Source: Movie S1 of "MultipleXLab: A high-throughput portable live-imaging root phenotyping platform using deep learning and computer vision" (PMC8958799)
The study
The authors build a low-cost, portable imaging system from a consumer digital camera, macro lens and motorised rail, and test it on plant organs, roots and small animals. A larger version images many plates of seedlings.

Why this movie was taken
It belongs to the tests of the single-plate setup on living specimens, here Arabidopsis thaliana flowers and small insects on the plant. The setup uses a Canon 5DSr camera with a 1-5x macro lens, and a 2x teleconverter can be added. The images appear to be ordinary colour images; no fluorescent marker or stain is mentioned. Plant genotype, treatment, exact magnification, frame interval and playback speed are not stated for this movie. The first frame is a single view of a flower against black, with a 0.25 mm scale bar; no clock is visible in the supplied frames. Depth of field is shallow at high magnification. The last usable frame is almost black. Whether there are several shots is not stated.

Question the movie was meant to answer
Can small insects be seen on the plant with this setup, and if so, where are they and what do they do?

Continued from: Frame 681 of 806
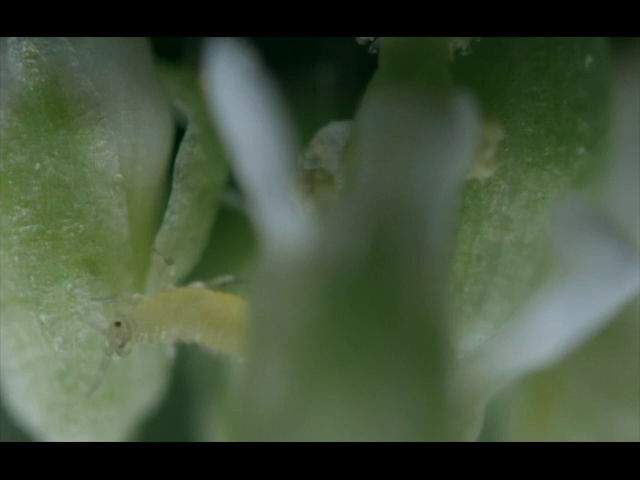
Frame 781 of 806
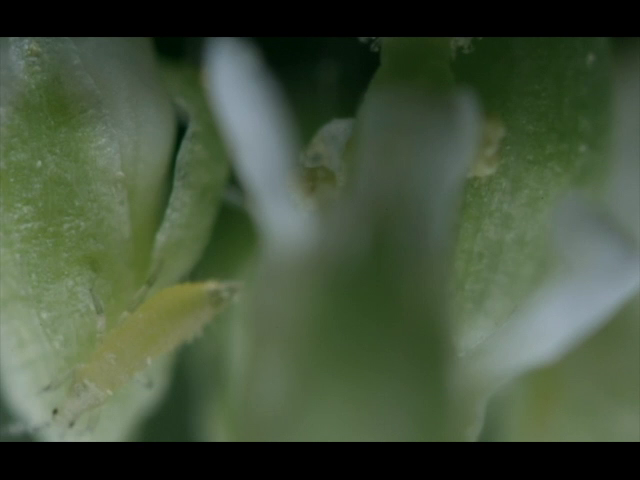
The larva walks head-first out from behind the front flower and down the neighbouring flower's sepal. It first stays nearly still apart from its head and antennae, then lifts its head, reaches forward and turns toward the sepal's pale, rounded end, probably its base. The head gains nearly half a body length, fastest in the middle, while the plant stays fixed. The spread antennae probe ahead, and the legs take new positions on the sepal and beside the cleft. The arched abdomen then emerges and straightens, so the legs probably pull the thorax forward while trunk muscles draw the flexible rear after it. With its tail clear, the larva has moved from one flower to the next.

The exposed body ends in a narrow, dark, bristled tip like the hidden larva's, which strongly supports a thrips larva of the same kind.

Sustained walking with the antennae leading fits exploration or relocation better than feeding, and no puncture or new damage is visible. The larva shows no recognisable pollen load, and its path leads away from the front flower's pistil, giving no sign of pollination.

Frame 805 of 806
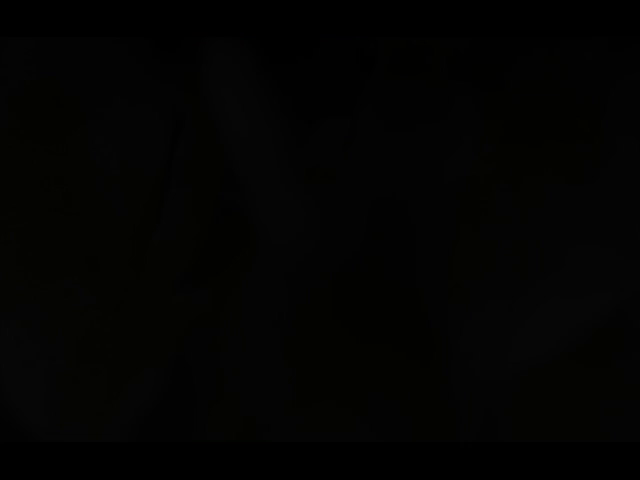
The larva keeps walking head-first toward the sepal's pale end as the movie fades out. A rear leg first shifts its foot down toward the cleft, then a leg farther forward swings ahead to a new hold. As the body advances, more of the rear leg shows between its nearly stationary foot and the trunk. The head passes out of view, and the bristled abdominal tip follows by roughly a tenth of the body length, while the sepals stay fixed. The planted legs probably push and pull the body as other legs step, with trunk muscles drawing the abdomen along.

These separate steps strengthen the reading of walking over mere stretching. The darkness is a fade, not a plant or animal response, and the larva can no longer be followed at the end.

Overall, the movie shows thrips-like larvae sheltering, exploring and walking among stalks, petals and sepals, and one passing from one flower to the next. At least two probably shared a flower. Feeding, pollen transfer and the exact number of individuals remain unresolved.

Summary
Small, soft-bodied, thrips-like larvae use an Arabidopsis inflorescence as shelter and walking surface. Their legs hold the plant, while trunk muscles probably shorten, bend and extend the fluid-filled body. Frame interval is unknown and cuts separate the shots, so times are frame numbers, not rates or one continuous journey.

The opening flower shows spread stigma papillae and no recognisable insect (15–69). One larva, head in a gap, briefly draws in its abdomen and partly lets it out (71–131). An insect, probably a larva, climbs a flower stalk from a fork (133–219). In an older flower, a larva wedged beside a curled petal pulls itself deeper (317–369) and stands head-down (409–447). After a cut, a larva is head-up, climbing and reaching with its antennae (449–543); the turn was not filmed. After another cut, a larva is head-down and crawls toward the petal base until little but its abdominal tip shows (545–621). Meanwhile a blurred yellowish body holds its place where the next shot resolves a resting larva near withered stamens (623–679), so two larvae probably share this flower. A larva then crosses to what appears to be a neighbouring flower and walks down its sepal until the fade (681–805). The flowers showed no visible growth or opening.

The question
Partly answered. The movie clearly shows that this setup can reveal small insects on the plant and resolve legs, antennae and bristles (71–131, 449–543, 623–781). They occupy a narrow gap on a green organ, a flower stalk above a fork (133–219), the crevice beside a curled petal (219–621), the area near withered stamens (623–679) and a neighbouring flower's sepal (681–805). They rest, flex, climb, probe with antennae, retreat into crevices and walk between flowers. Thrips larvae are the best fit, but the species is unconfirmed. The movie's listed title calls this feeding, yet no mouthpart contact, piercing or fresh damage is visible; the companion movie of thrips on tomato root shows the mouth cone against the root, a view missing here. Pollen transfer was not seen. Cuts, shallow focus and hiding leave the exact number of individuals and most routes between sites unknown.

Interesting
1. Larvae repeatedly occupied tight spaces, and one went deeper toward the petal base (317–369, 545–621). Thrips tend to crawl under surfaces for cover (PMC4717623), but humidity or food there could also attract them. The retreat is clear, but preference is uncertain from so few shots. Offer artificial crevices with and without humidity or nectar, and score time spent in each.

2. Sepals beside the larvae carry silvery stippling (219–269), which could be emptied, air-filled cells left by feeding. Confidence is low, because ageing or surface sheen could look alike. Compare infested with insect-free flowers of equal age, using viability stain and sectioned tissue.

3. Larvae stayed below the stigma in an older flower whose pistil stood above ragged, probably spent stamens, with pollen-like grains on the ovary, and one walked on to the next flower. They may eat leftover pollen without pollinating. Their position is fairly clear, but diet is unknown. Examine gut contents for pollen or pollen DNA, and add larvae to emasculated flowers beside pollen to count grains reaching the stigma.

